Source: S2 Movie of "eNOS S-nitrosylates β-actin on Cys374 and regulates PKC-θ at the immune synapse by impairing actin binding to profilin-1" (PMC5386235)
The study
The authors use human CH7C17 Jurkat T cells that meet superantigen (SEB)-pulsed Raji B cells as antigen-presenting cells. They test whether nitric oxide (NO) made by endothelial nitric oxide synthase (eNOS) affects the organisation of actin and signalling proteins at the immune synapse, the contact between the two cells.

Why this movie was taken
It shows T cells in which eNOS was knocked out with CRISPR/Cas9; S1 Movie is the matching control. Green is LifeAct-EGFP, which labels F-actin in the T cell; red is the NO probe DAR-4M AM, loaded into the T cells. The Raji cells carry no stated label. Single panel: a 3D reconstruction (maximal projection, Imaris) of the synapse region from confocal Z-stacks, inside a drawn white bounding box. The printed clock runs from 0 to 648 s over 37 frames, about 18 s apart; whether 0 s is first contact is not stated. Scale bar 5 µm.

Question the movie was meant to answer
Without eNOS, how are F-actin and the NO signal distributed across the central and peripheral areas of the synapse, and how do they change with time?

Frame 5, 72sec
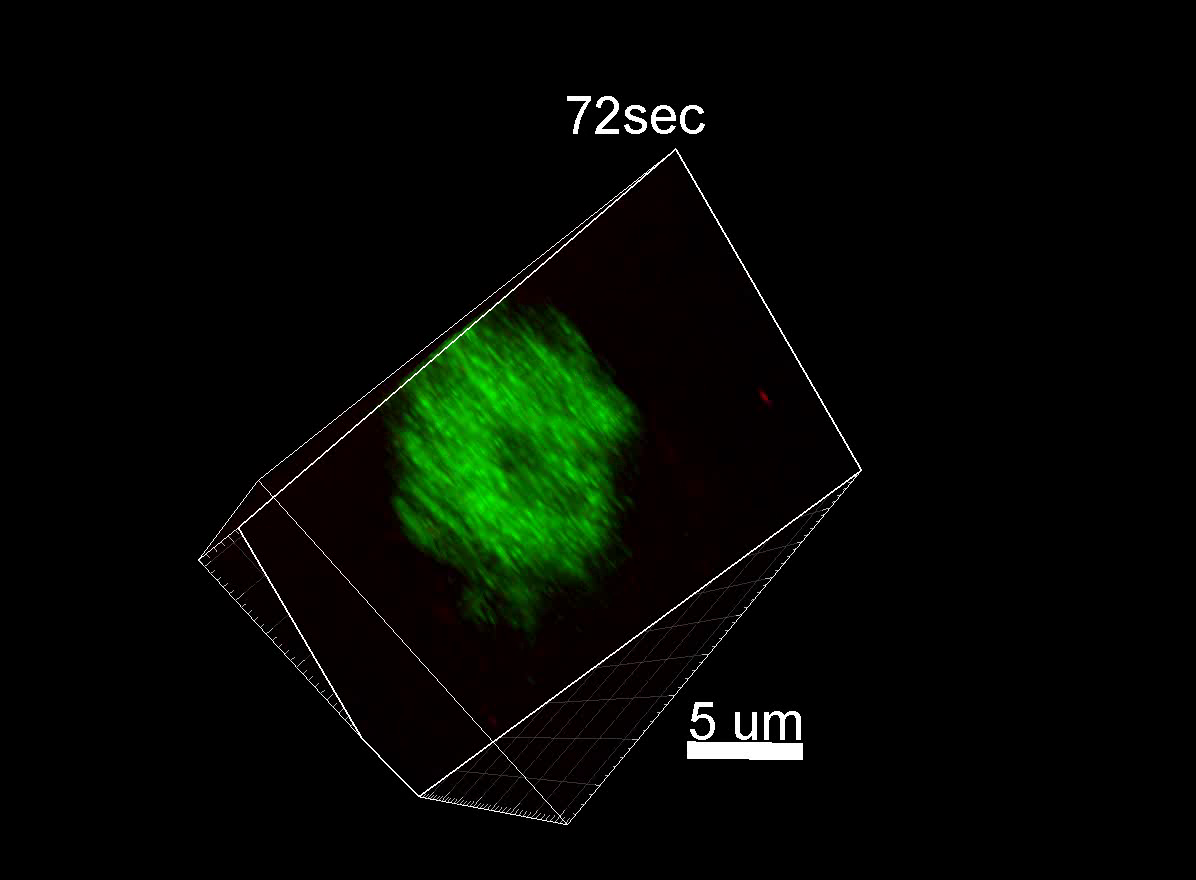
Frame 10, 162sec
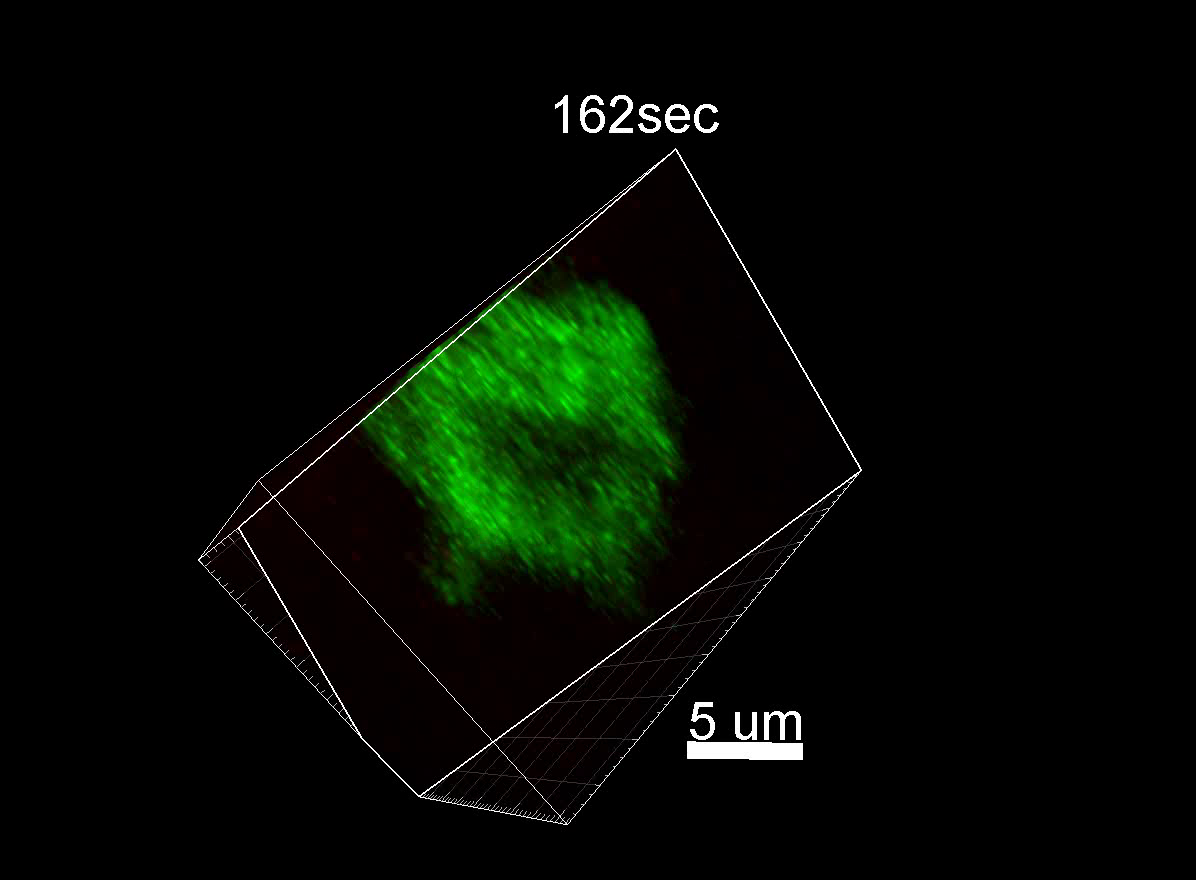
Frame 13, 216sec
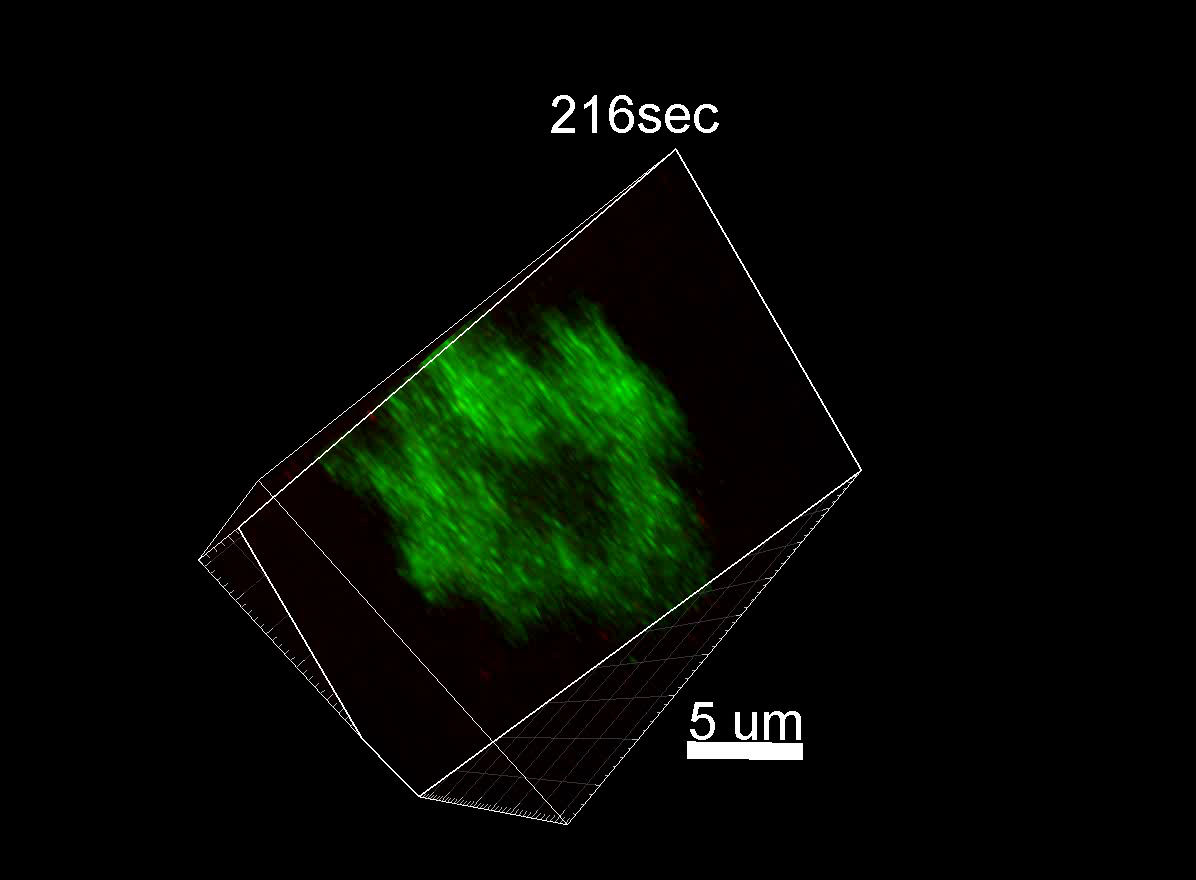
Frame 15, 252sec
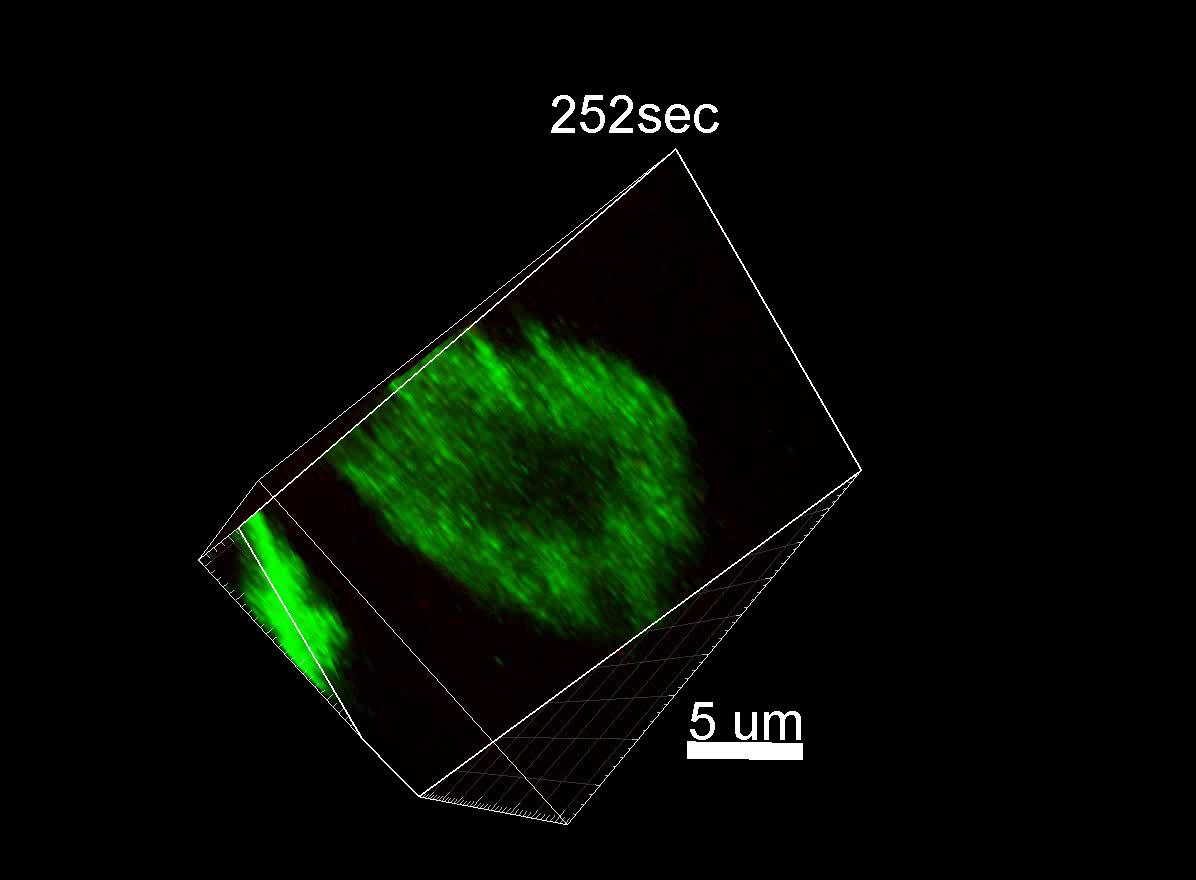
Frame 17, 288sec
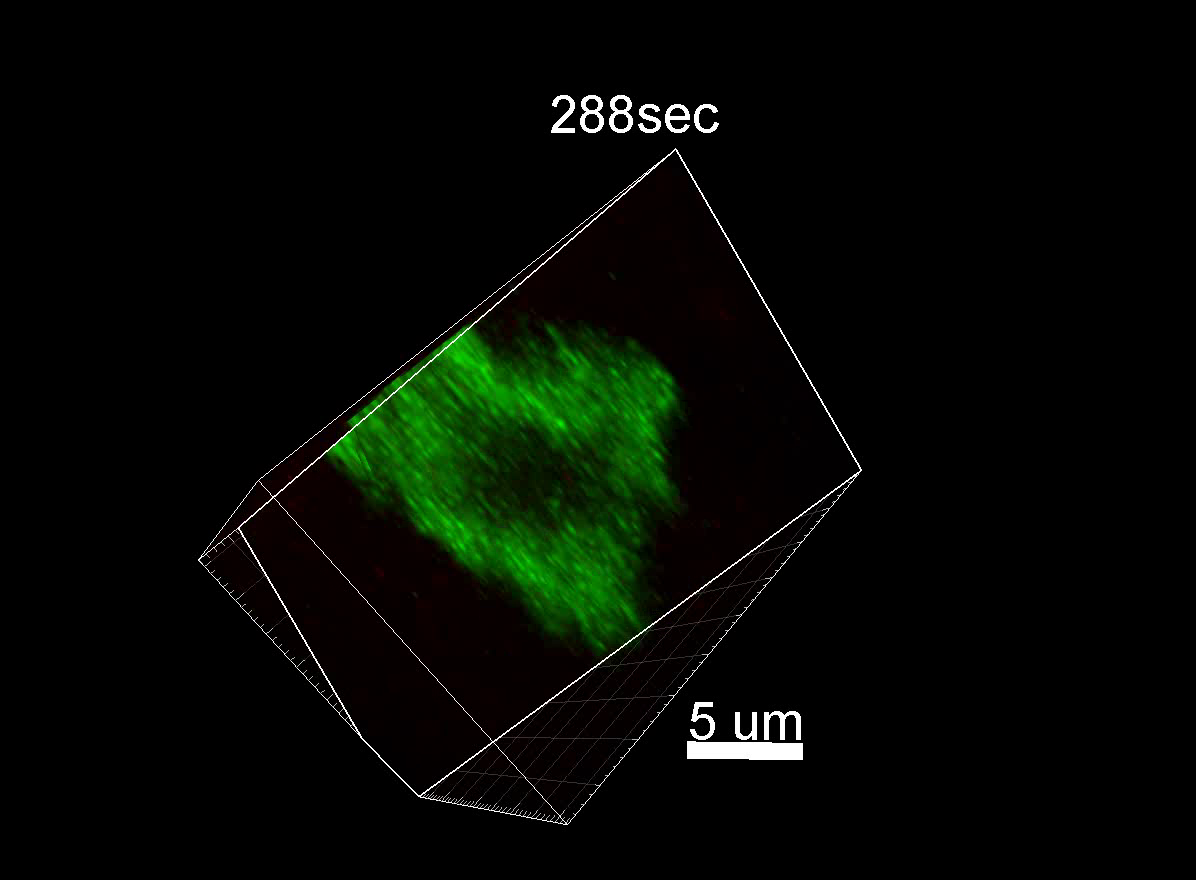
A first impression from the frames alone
The eNOS-deficient T cell clears F-actin in bouts, holds a ring for minutes, then loses it. Seen: a gap opens at 54-72 s and fills by 90-108 s. A larger gap opens from 126 s, persists to about 468 s, and is mostly filled by 486-504 s. F-actin is nearly even at 648 s although the contact remains spread. The notes say the control kept its clearing. Known: the actin-poor centre reflects a balance of edge assembly, inward flow, contraction and disassembly. Inference: without eNOS the cell may still make a clearing but fail to stabilise it. NO would then act on maintenance rather than initiation, for example by modifying cysteines on actin or its regulators so that assembly in the centre stays low. A steady-state measure of central F-actin would miss this distinction. One cell per genotype and a possible depth change keep this tentative.

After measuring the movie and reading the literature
Actin ring without eNOS opens, then slowly refills
In the one T cell shown that lacks the nitric oxide enzyme eNOS, the actin-poor centre of the contact lasted four to five minutes and then slowly refilled, whereas the one control cell kept its clearing; the paper already reports this, and the cause is not tested by the movie.

Three tests the idea needs could not be run: more cells, a rescue, and the contact plane in the original stacks. What follows rests on 1 knockout and 1 control cell.

A T cell first packs F-actin across the contact, then usually clears the centre and leaves a ring. The first reader saw the eNOS-deficient cell clear in bouts, hold a ring and lose it, and suggested that NO maintains the clearing rather than starting it.

The main course is seen. With the box masked and the neighbour cell cut away, the centre was brighter than the edge at 72-126 s, fell to 0.58 of it at 270 s and reached 1.11 at 648 s. Filling was gradual from about 360 s. Centre signal rose from 64 to 99 while edge and contact area were steady, so the centre gained actin signal in the projection. It was not clean: partial re-openings at 504-558 s reached 38% of the maximal gap.

The first bout is weak: a clear gap in one frame, 54 s, and at 72 s only a shallow dimple. It may be a trough between folds.

The control ratio falls below 1 at 36 s and then stays 0.71-0.95, with almost no late drift, although its gap area halves late. Onset depends on the measure. By ratio, lasting clearing starts at 144 s in the knockout and 36 s in the control; by gap area both first open at 54 s. 'Maintenance rather than initiation' is therefore not established.

Bleaching does not explain the refill. The bright neighbour probably does not: from 360 s there is no correlation, but over all frames from 234 s there is a borderline one (rho 0.41, p 0.047). Tilt or depth change remains open.

The source paper already says this: clearance delayed in the knockout, then progressive central accumulation after 5 min, not seen in control, so that eNOS fosters early and sustained clearance. Fig 4B plots the dip near 55 s, the later gap and the rejoining near 600 s; Fig 4A shows the same cell. The proposed chemistry is the paper's main mechanism. The plot and my pixels disagree near 210 s and at 440-590 s, perhaps through averaging or a different region.

Recovery of synaptic F-actin is also described for cytotoxic T cells in a review; the primary paper could not be opened.

Verdict: a fair reading of the movie, real in its main part, already reported. Cause and mechanism are untested here. Only an undiscussed one-frame dip in one cell is left.

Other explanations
1. Ordinary cell-to-cell variation, unrelated to eNOS (about 0.2). For: 1 cell per genotype visible; control gap also shrinks late; F-actin recovery is known in CTL. Against: the authors' n = 4 and 7, shown without error bars.
2. Tilt or depth change so that cortical actin projects over a lasting gap (about 0.18). For: maximal projection; the cell changes shape in Fig 4A. Against: contact area and total signal steady from 360 s. Not testable here.
3. Haze from, or contact with, the second green cell (about 0.06). For: returns at 414 s; rho 0.41, p 0.047 from 234 s. Against: present at 234-270 s near the deepest gap; rho 0.12 from 360 s; gap stays mostly filled at 612-630 s when the neighbour is almost absent.
4. Bleaching or display scaling (about 0.01). Against: centre rises while edge is constant.
Separate question, the 54 s gap: a trough between folds during spreading (about 0.6). For: 1 frame, bordered by a bright streak on a narrow contact. Against: Fig 4B centre dips at the same time.

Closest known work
Nearest: PMC5386235 (source, opened): same cell, same delayed clearing and refill. Left as new: only that the 54 s dip, plotted but not discussed, could be a failed first clearing (1 frame, 1 cell).
PMC7890359 (review, opened at passages): F-actin recovery at the cSMAC ends granule secretion in CTL, citing Ritter 2017 (PMC5559056, could not be opened). Same: clearing then refill. Different: CTL, not eNOS.
PMC8137968 (review, opened at passages): NO on Cys374 lowers profilin binding, polymerisation and flow. Same mechanism; no time course of refilling in the passages read.
PMC4448150 (not opened, abstract only): actin falls across the CTL synapse within 1 min. No NO or refill in the part seen.
PMC12936205 (not opened, abstract only): actin waves and outward microclusters; not eNOS.

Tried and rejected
Earlier segmentations failed (a check stopped with an error; a check lost most of the contact in frames 11, 12, 24 and 32) and were replaced. Enclosed-basin depth was dropped as the main score because the gap often opens to one side. Neighbour haze: mixed, rho 0.12 from 360 s but 0.41 (p 0.047) from 234 s. Bleaching and repeated frames not supported. Sector profiles were too uneven to give a direction of filling. S3, S6 and S9 do not test knockout refill.

